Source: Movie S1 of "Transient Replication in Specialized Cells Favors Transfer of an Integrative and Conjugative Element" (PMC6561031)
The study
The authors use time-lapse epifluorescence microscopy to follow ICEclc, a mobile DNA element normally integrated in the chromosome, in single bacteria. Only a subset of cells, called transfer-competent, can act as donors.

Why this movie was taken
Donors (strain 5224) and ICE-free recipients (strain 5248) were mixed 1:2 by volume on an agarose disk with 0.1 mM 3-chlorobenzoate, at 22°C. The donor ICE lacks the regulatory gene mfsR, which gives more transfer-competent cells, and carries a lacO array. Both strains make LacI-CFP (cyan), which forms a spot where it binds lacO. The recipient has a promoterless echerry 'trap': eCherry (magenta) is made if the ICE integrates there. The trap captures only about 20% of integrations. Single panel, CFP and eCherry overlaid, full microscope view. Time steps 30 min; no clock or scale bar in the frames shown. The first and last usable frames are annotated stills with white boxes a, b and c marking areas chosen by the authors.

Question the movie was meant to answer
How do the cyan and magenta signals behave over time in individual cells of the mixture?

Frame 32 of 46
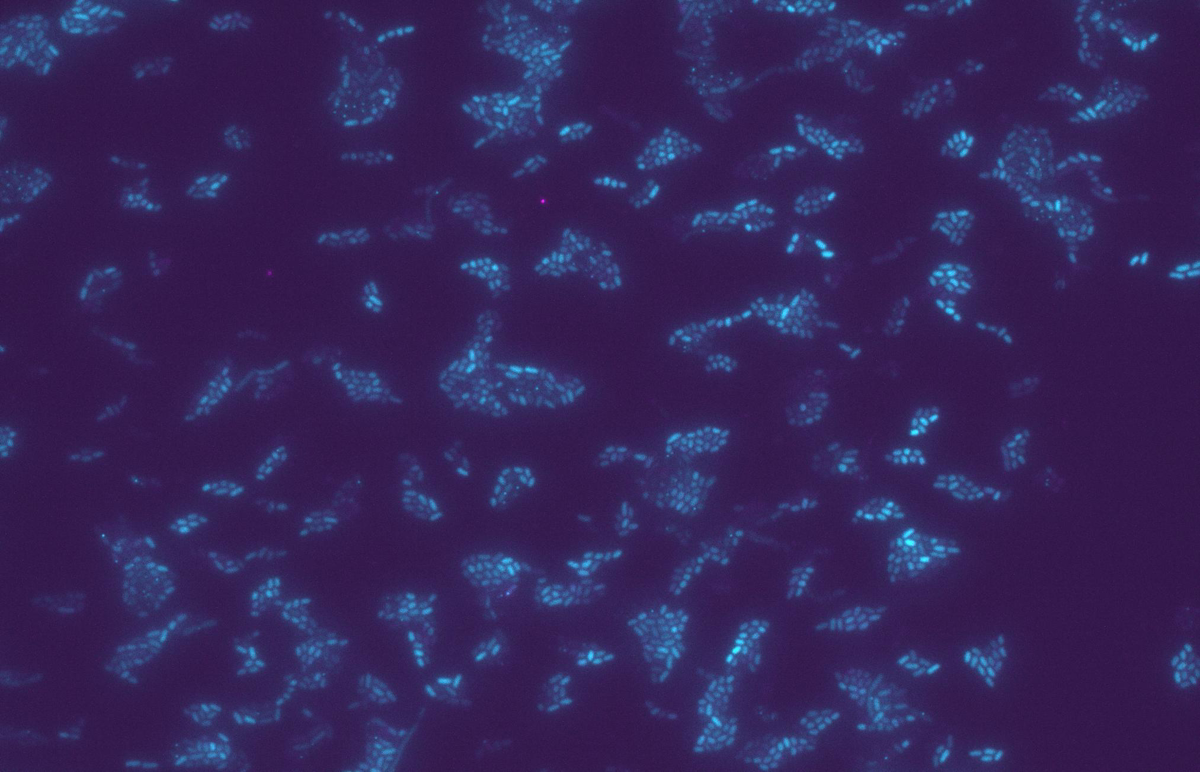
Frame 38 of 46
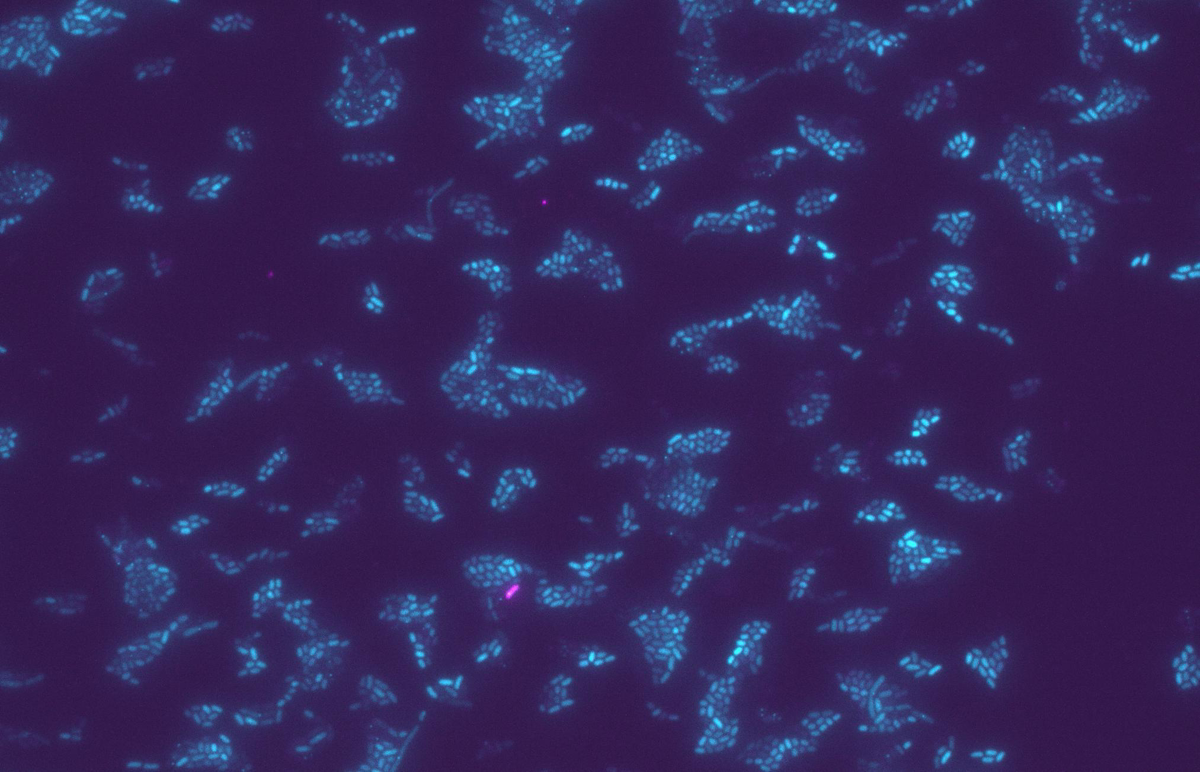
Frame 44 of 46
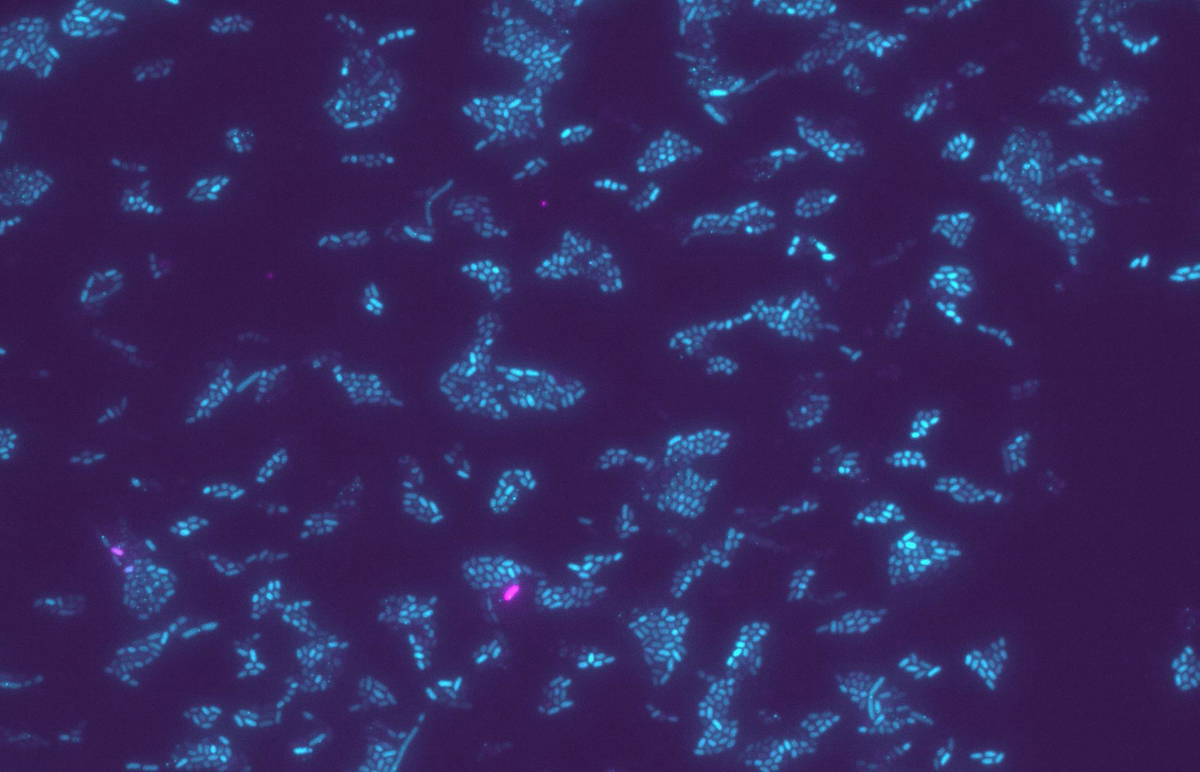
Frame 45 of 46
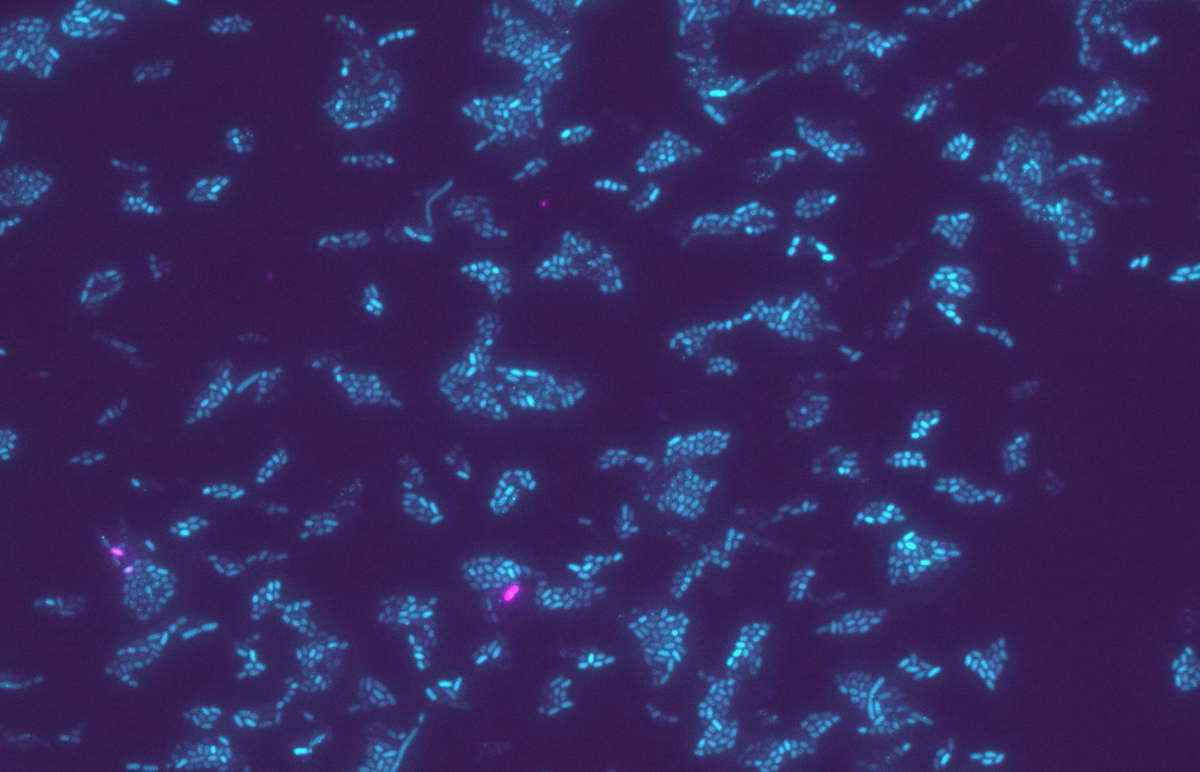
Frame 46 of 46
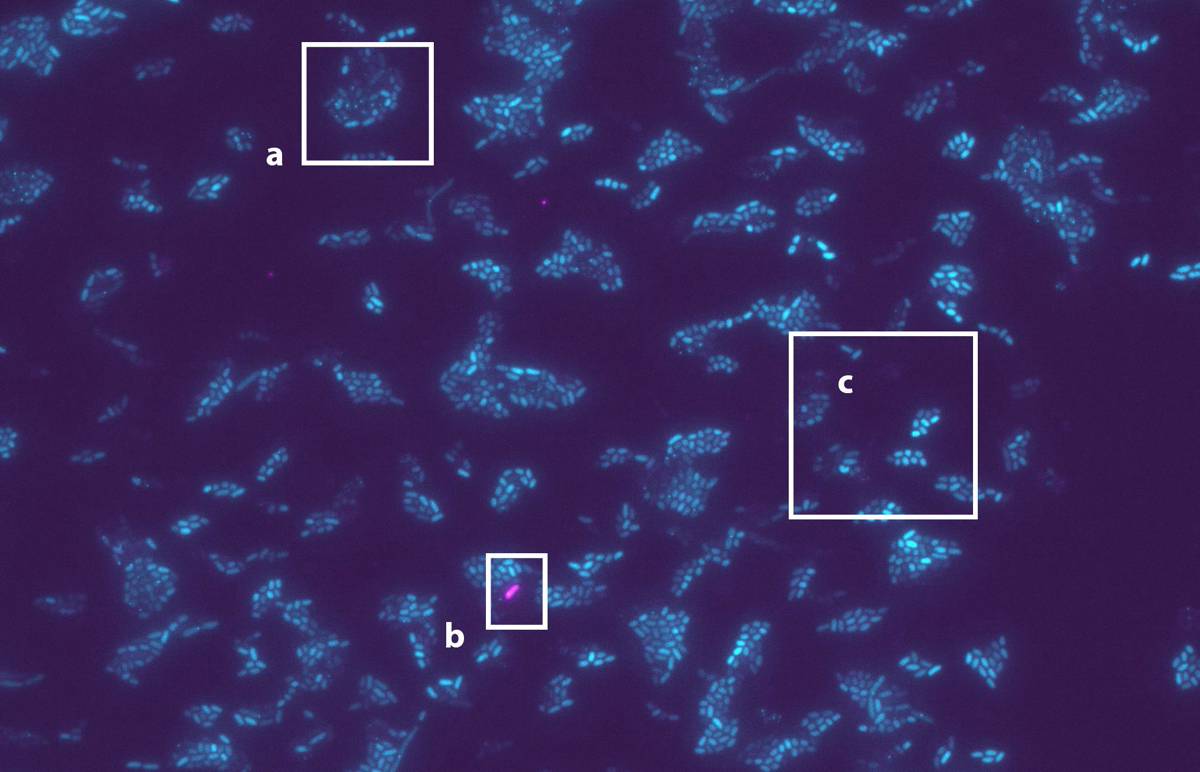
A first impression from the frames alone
Two separate cells a cell apart switch on eCherry about 1.5 h apart: clustered integration. Seen: one rod becomes visibly eCherry-positive from frame 40 and a second from about frame 43, both brightening in place, with focus-carrying cells between and near them. Only about three fixed cells in the whole mixture do this, so two together is striking. Inference: one donor may have served two recipients, a new recipient may have passed the ICE on, or neighbours may share a permissive state. Two events cannot exclude chance or local donor abundance.

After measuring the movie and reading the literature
Two neighbouring cells separately acquire the mobile element
Two nearby but separate bacteria, out of only three in the whole field that stayed red, switched on the integration reporter a little over an hour apart; one donor cell serving both is a plausible but untested cause, and one donor serving two or three neighbours is already described in print.

What cannot be shown comes first. The movie has no phase channel, no marker of strain or donor state, and no second field, so a common donor cannot be proved. One test counted against it: a persistent focus near the cell, which seemed to single out a donor between the pair, is also present for 387 of 543 similar cells, and for 189 of 543 at a stricter threshold that both cells of the pair pass.

The pair itself is real. At the upper edge of the lower-left colony, rod A begins to show eCherry at frames 39-40 and rod B at 42-43. Both brighten steadily in place, 1.1-1.4 h apart and 21-22 px apart, or 1.6-2 cell lengths. They are two of only three persistent eCherry cells in the field. Frame 46 lacks the signal only because it is an annotated copy of frame 39.

They are not recent sisters: both can be followed by eye as separate, undividing bodies to about frame 14, some 12 h before either turns magenta. B shows no focus beyond controls until about frame 32 and a clear one from frame 38, roughly 2-5 h before eCherry; 11 of 543 comparison cells gain as much. The paper's interval is 3.5-10 h. A's focus is weak and ambiguous. The same measure finds the box-b cell's obvious focus before its eCherry.

A dim rod with one focus lies between A and B, and a third neighbour gains a lasting spot at frame 31 without eCherry. With a trap that catches about 20% of integrations, one donor serving several neighbours is plausible (about 45%). But transferring donors mostly show three or four foci, and separate local donors or chance are almost as likely (about 42%). Random placement gives so close a pair in 1% of draws, but in up to 16% if eligible cells are patchy. "Clustered integration" is not established by three events. Onward transfer from A is unlikely on timing and lack of contact.

The favoured reading is already in print. The source says single transfer-competent donors pass ICEclc to 2-3 recipients, citing its reference 14, discusses quasisimultaneous transfers, and shows in Fig. 5b and S5b two recipients gaining foci beside one donor, one turning red. Left as new is one undescribed pair in which both neighbours turn red. ICEBs1 spread in clusters is also described.

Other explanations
(1) Two different local donors, or plain chance: about 42%. About 45% of delta-mfsR cells are tc (strain 5233, donors alone) and focus-carriers are common. Three events placed at random on 1,013-1,032 cell-like maxima give a pair within 20.5 px in 1% of draws, rising to 2%, 3-4%, 8% and 15-16% if 50, 25, 10 or 5% of tiles are eligible. With n=3 and a pair chosen after the fact, clustering is not established. (2) Onward transfer from A to B: about 4%. A and B are not in contact, B's focus appears before or as A first reddens, and ICEclc transfer needs tc development in stationary phase. Not directly tested, since no transfer-deficient recipient is available. (3) Sisters inheriting one event: about 3%. They are separate for about 12 h before eCherry and B has no focus before about f32; lineage before f14 is unresolved. (4) Shared permissive recipient state: about 4%, not testable here. (5) Lysis, autofluorescence or display artefact: about 2%, as the rises are rod-shaped, monotonic and in place, unlike the flashes; the movie ends before long-term persistence of B can be judged (4 frames).

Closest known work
Nearest, opened: PMC6561031 (the source). Same strains and conditions; it shows one donor with two neighbours gaining foci (one integrated, one perhaps aborted) and states 2-3 recipients per donor. What is left here is one undescribed pair in which both neighbours become eCherry-positive, with the donor unidentified. Its ref. 14, Delavat et al. PNAS 2016 (named in Table S1), was not available (the one PMC id tried was not in the open collection), so I know it only as cited. PMC9578413 (passages opened): ICEBs1 spreads in clusters in B. subtilis, mostly by second-generation transfer; clustering is alike, but element, host and mechanism differ. PMC6812849 (passages opened): growth arrest of ICEclc tc cells; the passages seen do not address paired recipients.

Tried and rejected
Sister origin: rejected back to about f14 by eye. Signal drop at f46: rejected, a copy of f39. D as specific proof of a shared donor: rejected, since 387 of 543 cells (189 of 543 at the stricter threshold) also have a persistent focus nearby. A convincing focus in A: not found. Automated track of A before f18: discarded, it hops to N. First focus-sharpness script: no output, rerun as a check. Clustering null: run but weak with three events. Searches for the 2016 PNAS paper failed.

